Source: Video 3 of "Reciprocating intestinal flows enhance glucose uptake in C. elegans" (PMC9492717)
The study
The authors film the movement of gut contents in living C. elegans during the defecation motor program (DMP), a periodic program of muscle contractions, and measure uptake of fluorescent glucose by intestinal cells. They compare wild type (N2) with three defecation-defective mutants: unc-16(e109), egl-8(sa47) and exp-1(sa6).

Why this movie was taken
It is one of four movies used to visualise intestinal flow. The file does not name the strain; from the order in the paper it is probably egl-8(sa47), a mutant described beforehand as defective in contraction of body wall muscles around the posterior intestine, but this is unsure. One L4 or young adult worm is in M9 buffer with OP50-1 bacteria and 1.0 µm fluorescent particles, which appear white both in the gut and in the surrounding fluid. Single panel, upright DIC microscope, 20x objective, high-speed camera at 60 fps for about 45 s; playback speed is not stated. The word "Defecation" is printed on some frames. The scale bar is unlabelled (100 µm in the matching figure).

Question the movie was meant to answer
How do particles in the intestine move during the DMP in this strain: in which direction, how far and how fast?

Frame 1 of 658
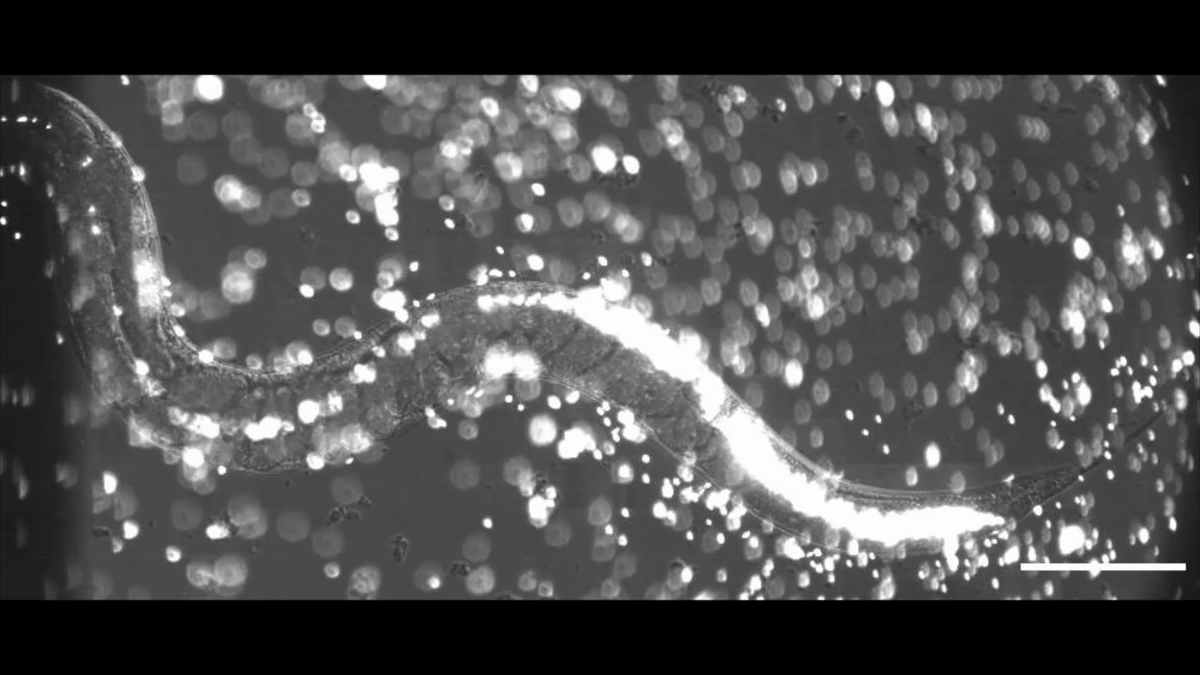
The gut of *C. elegans* is a tube of 20 epithelial cells around a single lumen. It has no muscle coat along most of its length, so its contents are moved mainly by pharyngeal pumping at the front and by the defecation motor program at the back. In wild type, known from other work, a calcium rise in the intestinal cells starts this program about every 45–50 s. The posterior intestinal cells release protons that make the overlying body wall muscles contract, pushing contents forward. Anterior body wall contraction follows, then the enteric muscles, driven by the neurons AVL and DVB, open the anus and expel waste. EGL-8, a phospholipase Cβ, supports this signalling, so if this is *egl-8*, the posterior squeeze may be weak or missing and the forward flow reduced.

Here the worm has swallowed the particles and stored most of them posteriorly. They fill a wide, continuous stretch of lumen that narrows to a point just before the tapering tail, where the rectum begins, while the anterior gut appears to hold only scattered clusters, some of which may lie outside the body. The packed rear lumen suggests the worm is between expulsions, with the exit probably closed, though one frame cannot show whether any muscle is contracting.

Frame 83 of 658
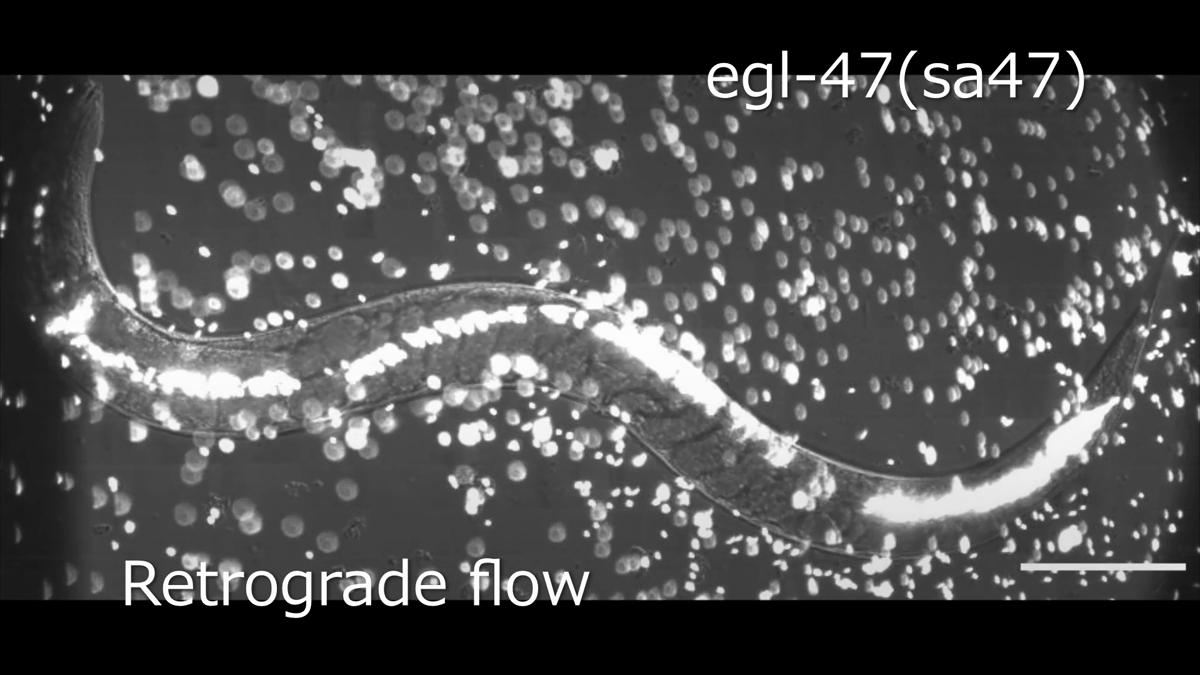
The gut is sending its contents toward the head. Nothing flows for about the first ten frames. Then the packed column in the mid and posterior intestine sends a narrow stream forward, which reaches the front of the gut by about frame 35, turns the sparse anterior lumen into a nearly continuous string of particles and builds a dense pool behind the pharynx. Later the string breaks into clusters and slows, while the lumen behind mid-body thins into a gap and leaves a separate plug next to the rectum. The worm starts sliding tailward almost as soon as the flow begins, by roughly 90 µm in all (if the bar is 100 µm), so the headward transport is real flow and not body displacement.

No expulsion is visible, so rear pressure with a closed exit would explain this flow. Mid-body gonad and the plug's tip slide back by about the same distance, to within roughly 10 µm, so the rear body does not visibly shorten as a strong posterior contraction should make it. A weak squeeze, or body bending during the backward slide, could still press the lumen; egl-8(sa47) worms are known to raise backward movement around defecation even when the posterior contraction is missing (PMC4657007). Forward flow is therefore not abolished here. The printed "egl-47(sa47)" is probably a slip for egl-8, since sa47 is the egl-8 allele studied.

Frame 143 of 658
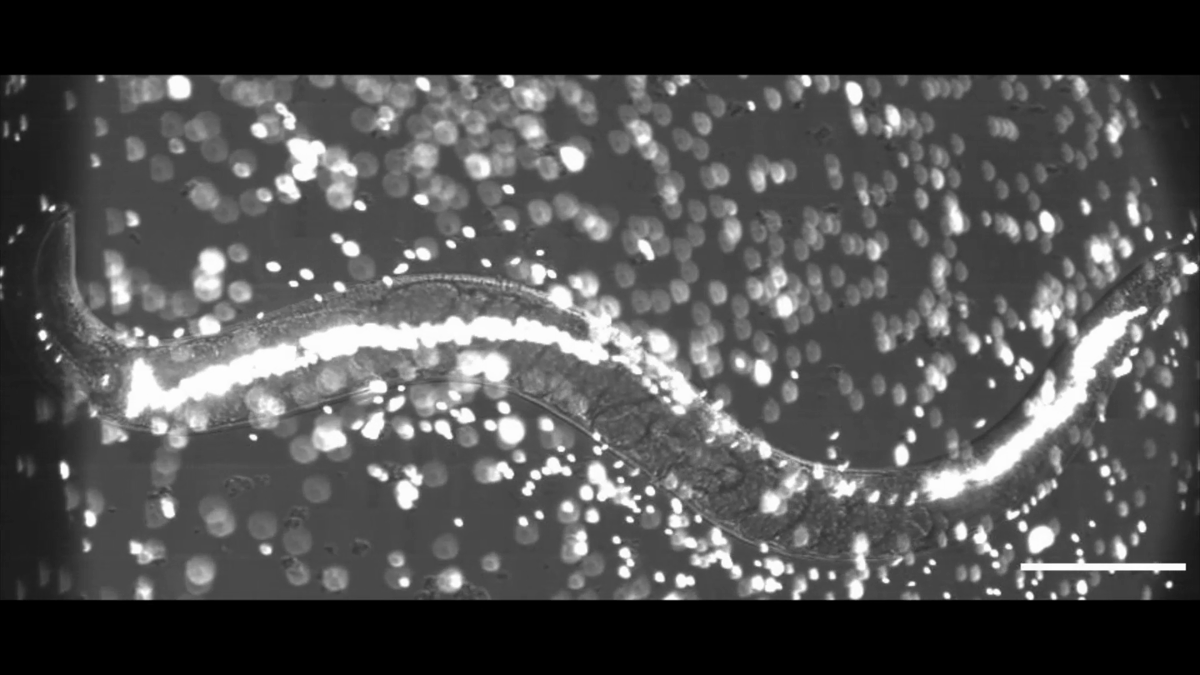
The anterior gut is now holding the forwarded contents, as the headward flow fills it and then tapers off. The two anterior clusters merge early in the interval into one column running from the front of the gut to mid-body, while the lumen behind it thins to scattered particles. The worm keeps sliding tailward, so this redistribution within the body is still net headward transport, though a focus shift early on probably exaggerates the brightening and merging. The front pool keeps a blunt wedge shape and no particles visibly enter the pharynx, which suggests that the pharyngeal-intestinal valve holds against the pressure.

The rear plug moves mostly with the body, so little of it appears to join the forward flow. A notch divides it for much of the interval, then largely fills in. This could be a local squeeze by posterior muscle, but bending or focus could also produce it. No expulsion is visible. The printed "Retrograde flow" disappears late in the interval, consistent with this phase ending.

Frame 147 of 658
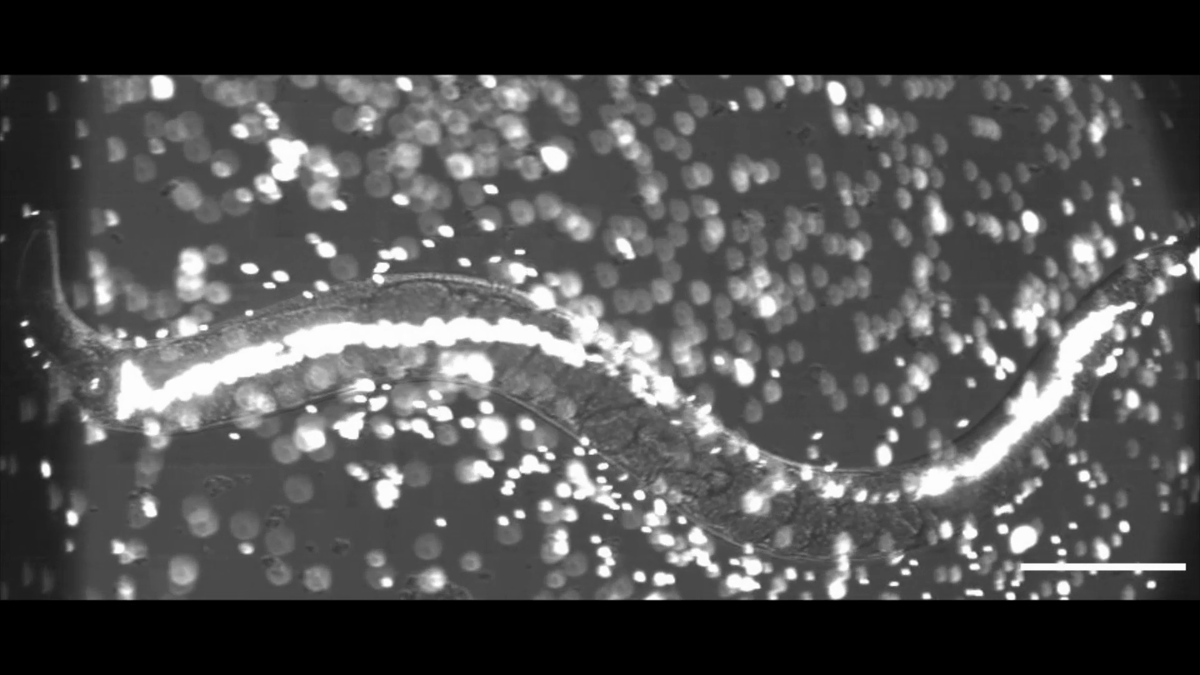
The gut is in a pause. The forwarded contents stay in the anterior lumen, the rear plug stays against the rectum, and no particles visibly pass through the thin stretch between them. The worm and the surrounding fluid particles shift headward together, so the view itself has probably moved. The body lags slightly behind those particles, consistent with a small further slide tailward, while both columns travel with the body and keep almost the same outline. The shift is therefore not intestinal flow.

The front pool neither enters the pharynx nor drains back, so pressure along the lumen has probably evened out for now. In wild type, relaxation of the posterior muscles lets contents return toward the rear. That return is not visible here, but four frames are too few to say it is missing. The plug shows no clear squeeze and its tapered end loses nothing, so I see no sign of the expulsion step.

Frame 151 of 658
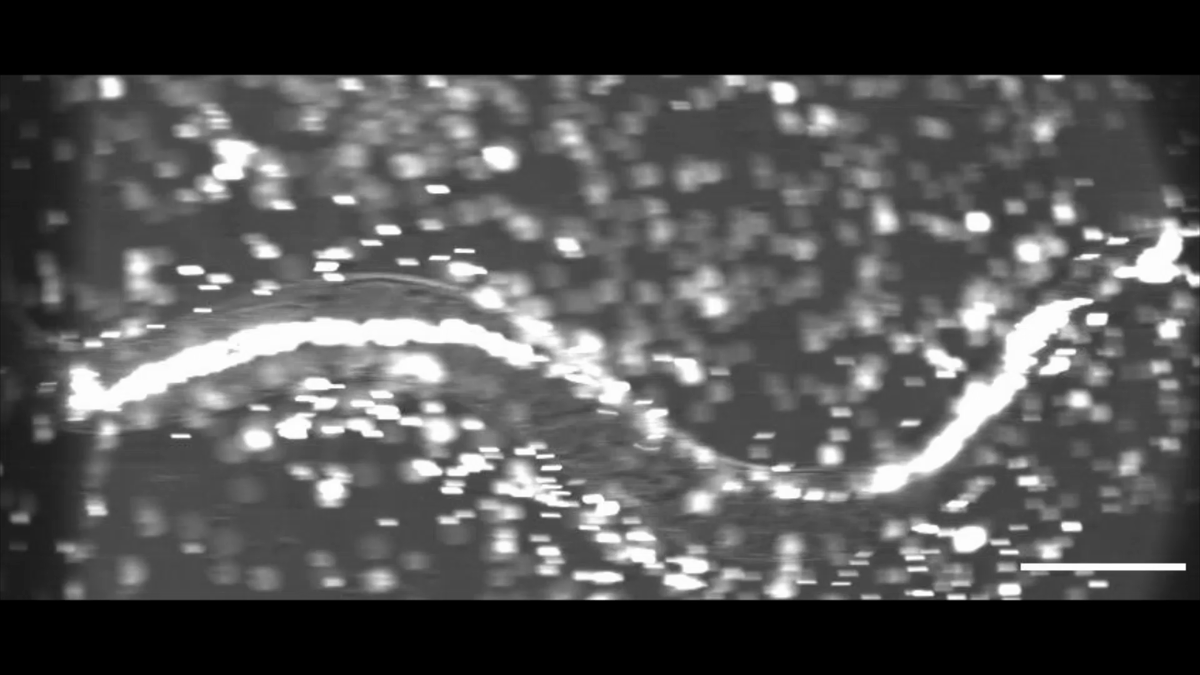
The gut is still paused, with the forwarded contents in the anterior lumen and the plug in front of the rectum. Both columns and the surrounding fluid particles shift headward by nearly the same amount, so the view is moving again and this is not intestinal flow. Motion blur smears the particles, so the smoother outlines of the columns do not show filling or squeezing. The sparse lumen between them still carries no obvious stream in either direction, so return flow has not visibly begun.

A dense particle mass beside the tail comes into view, but its edge was already present at the start of the interval. The plug keeps its tapered end and shows no clear loss, and no stream links it to the mass. The mass could be waste from an earlier expulsion, or simply particles clumped or stuck near the tail. It is therefore not evidence that the enteric muscles have just opened the anus.

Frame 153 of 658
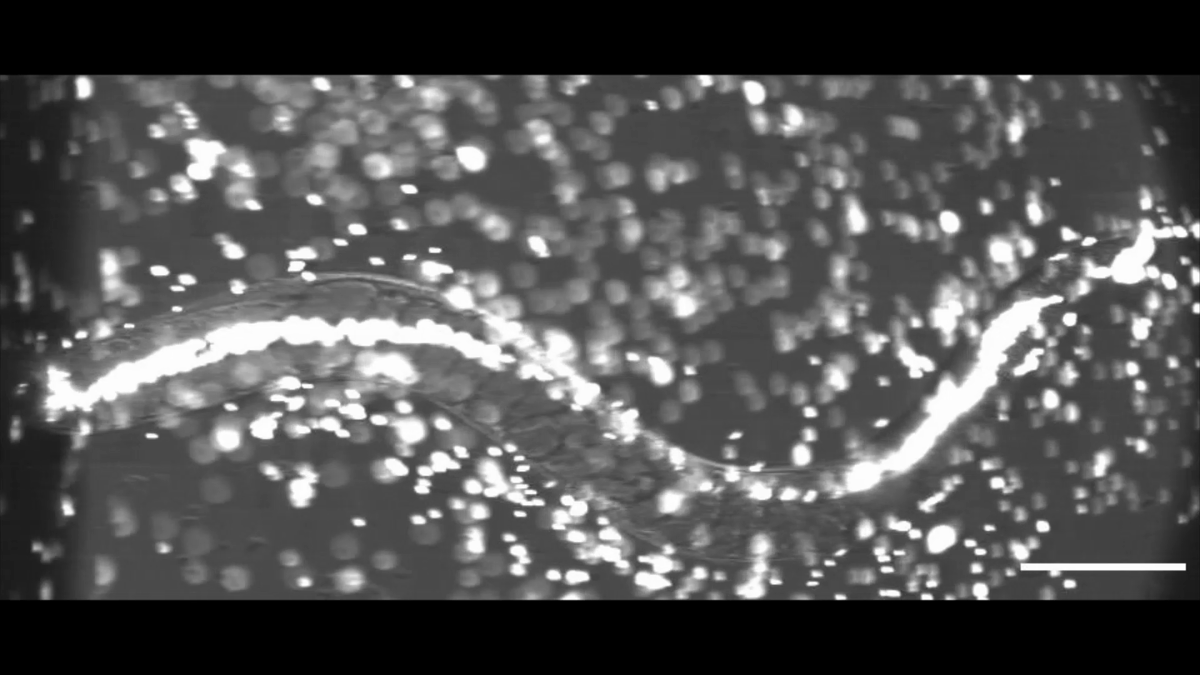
The gut is still paused, with no visible flow in either direction. The worm, both lumen columns and the surrounding fluid particles shift headward together by almost the same amount, nearly all of it at the start of the interval, so the view moved and the worm barely slid. As the motion blur clears, separate clumps reappear along the edges of the anterior column. The contents are therefore still packed particles, and neither column has visibly been squeezed or drained.

The sharper view also shows tail tissue continuing past the plug's tapered end. The dense mass lies farther along, against or overlapping the tail, with a stretch of roughly 30 µm between them (if the bar is 100 µm) that holds no continuous stream. This would fit a closed, nearly empty rectum with old waste or stuck particles outside the anus, though the anus itself cannot be made out. The mass keeps its distance from the plug, so the enteric muscles have not visibly expelled anything here.

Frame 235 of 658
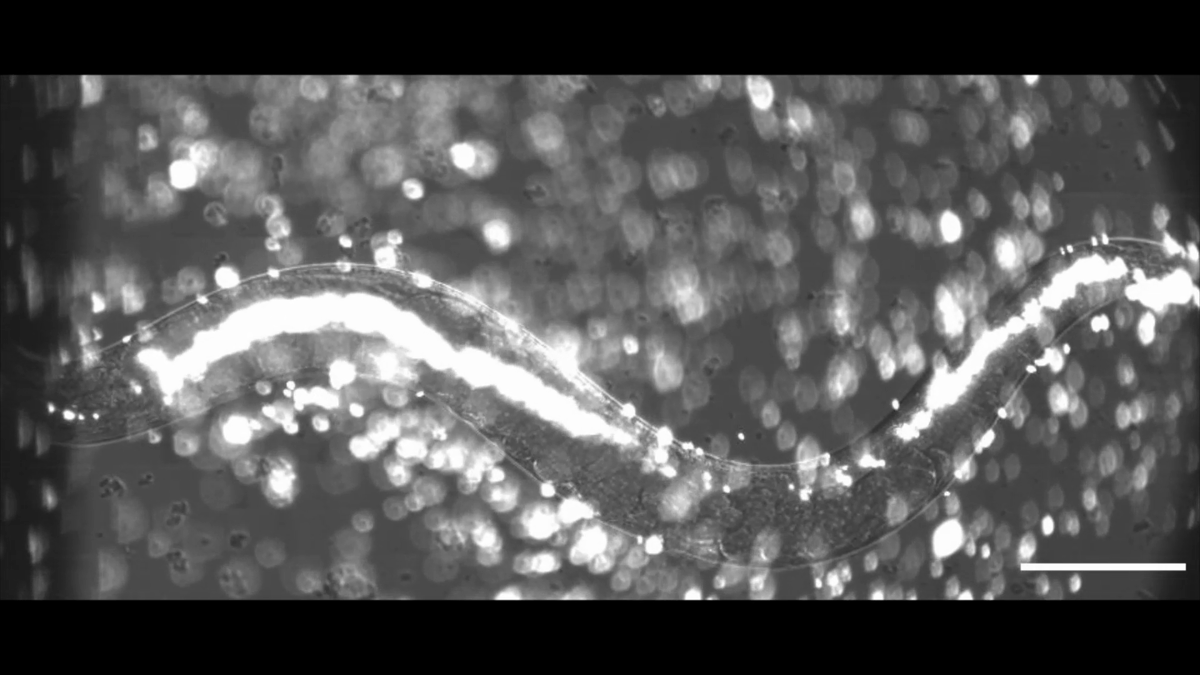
The gut is still holding its contents in two stores while the worm slides tailward. The surrounding particles now stay put, so this is true body movement: the worm shifts about 55 µm (if the bar is 100 µm), slowing at the end. The anterior column travels with it and keeps nearly the same length after an early apparent extension. That extension comes with a focus change that also broadens the column, so it is weak evidence for return flow.

The slide brings what is probably the back of the pharynx into view. Contents stop at a blunt, notched front, and only a few particles sit ahead of it, probably swallowed rather than refluxed. This strengthens the case for a closed pharyngeal-intestinal valve.

The rear plug looks slimmer in front and fuller toward its tip, perhaps from slight rearward settling, though bending or focus could also explain it. The plug nearly closes its gap to the dense mass, which shifts less than the tail does. This favours material outside the body over a fresh expulsion.

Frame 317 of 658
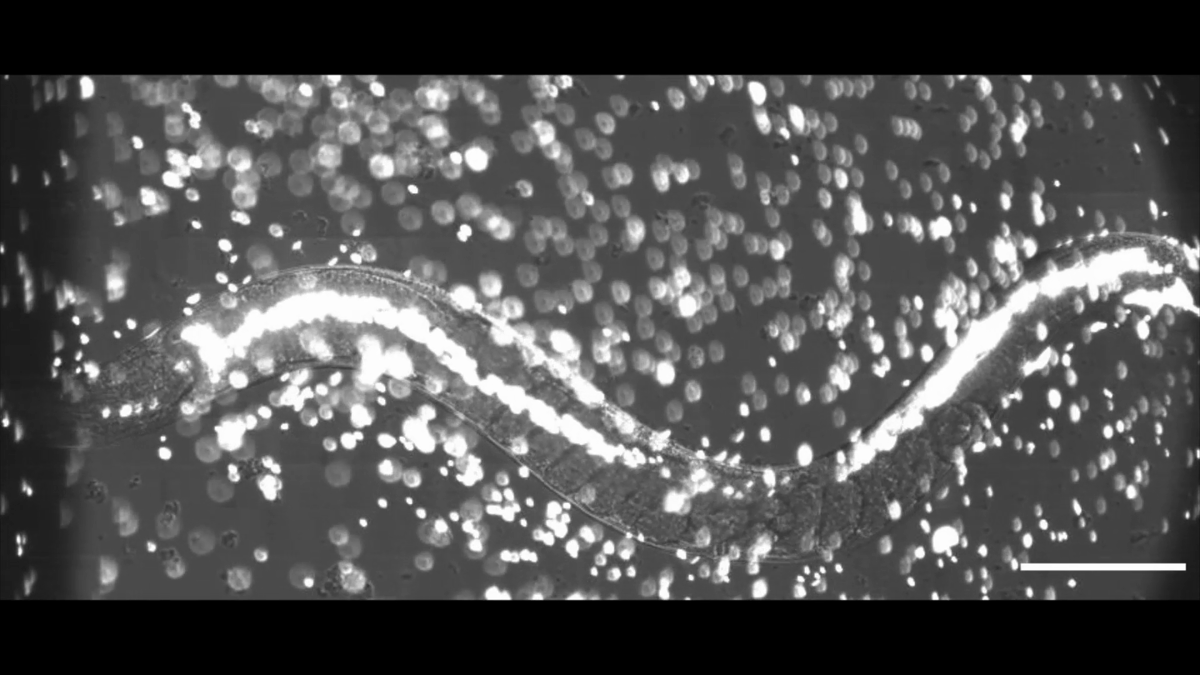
The gut remains in its holding phase, with no clear stream between the two stores and no visible expulsion. The worm keeps sliding slowly tailward, about 25–30 µm if the bar is 100 µm, and the front of the anterior column and the tip of the rear plug move about equally with it. The column's notched front still meets the back of the pharynx, consistent with a closed valve.

The plug looks longer toward mid-body and the anterior column thinner. Both changes reverse and recur with focus, so they show neither return flow nor a muscle squeeze.

Block-like cells lie beside the sparse mid-body lumen, probably oocytes of a young adult. The gonad may press the gut narrow there, which could help keep the stores apart without active contraction; this is a guess.

The tail slides past the dense mass, which hardly moves, so the plug's tip now lies alongside it. This strengthens the case that the mass is outside the body.

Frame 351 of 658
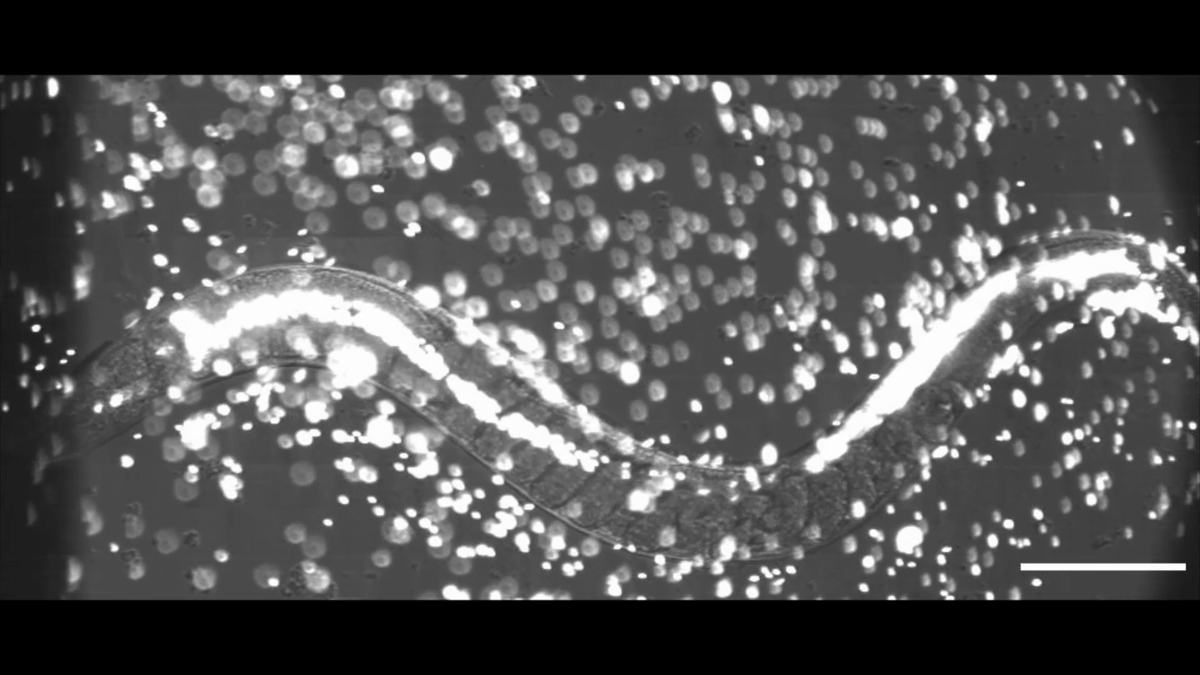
The rear store shows slight headward spread, but there is no stream to the anterior lumen, so the gut is still mostly holding. After allowing for the late shift of the view, the worm has slid about 10 µm farther tailward (if the bar is 100 µm). The front of the plug advances by a similar distance past the neighbouring gonad, and its loose clumps become a denser, narrower tip. Nearer the rectum, the plug becomes slimmer, with a step in its width.

Thinning behind and advance in front would fit a weak squeeze by posterior body wall muscles, perhaps the start of another cycle. However, the displacement is small, and sliding, bending or a focus change could produce it. The same focus change probably explains the fuller front of the anterior column and the loss of small clumps at its rear.

The valve still appears to hold. The dense mass stays nearly fixed among the outside particles, and no expulsion is visible.

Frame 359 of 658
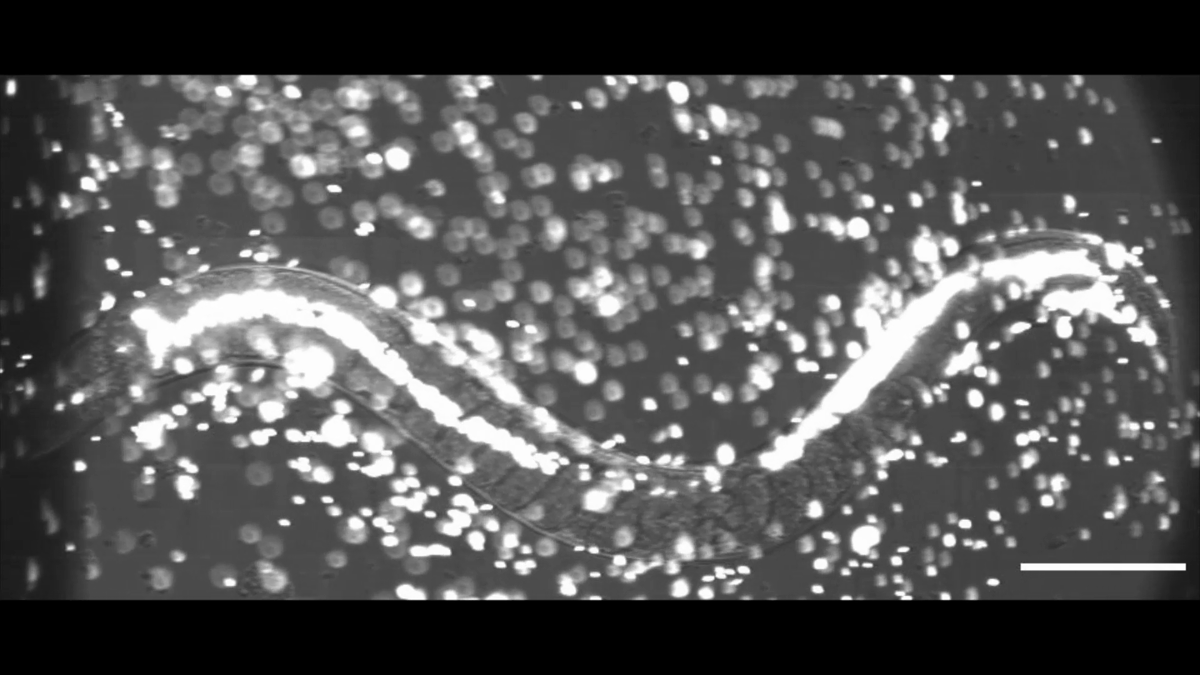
The rear store is still spreading headward slightly, while the anterior store simply holds. Most of the apparent motion is the view shifting again, because the outside particles move with the worm; relative to them, the worm slides only about 3–4 µm tailward (if the bar is 100 µm). The front of the plug lags by about that much, so it gains a few micrometres on the neighbouring gonad. The thicker part behind its narrow tip seems to advance about twice as far or more, although its edge is hard to follow.

Continued movement in the same direction slightly strengthens the case for weak posterior pressure, but no contraction is visible, and lumen contents lagging behind a sliding body could also look like this. The thin neck within the plug near the tail was already present, so it is not a new squeeze.

No particles cross to the anterior column, whose front still ends at the pharynx. More tail is now in view, with no stream leaving the plug, and the dense mass stays with the outside particles, so there is no sign of expulsion.

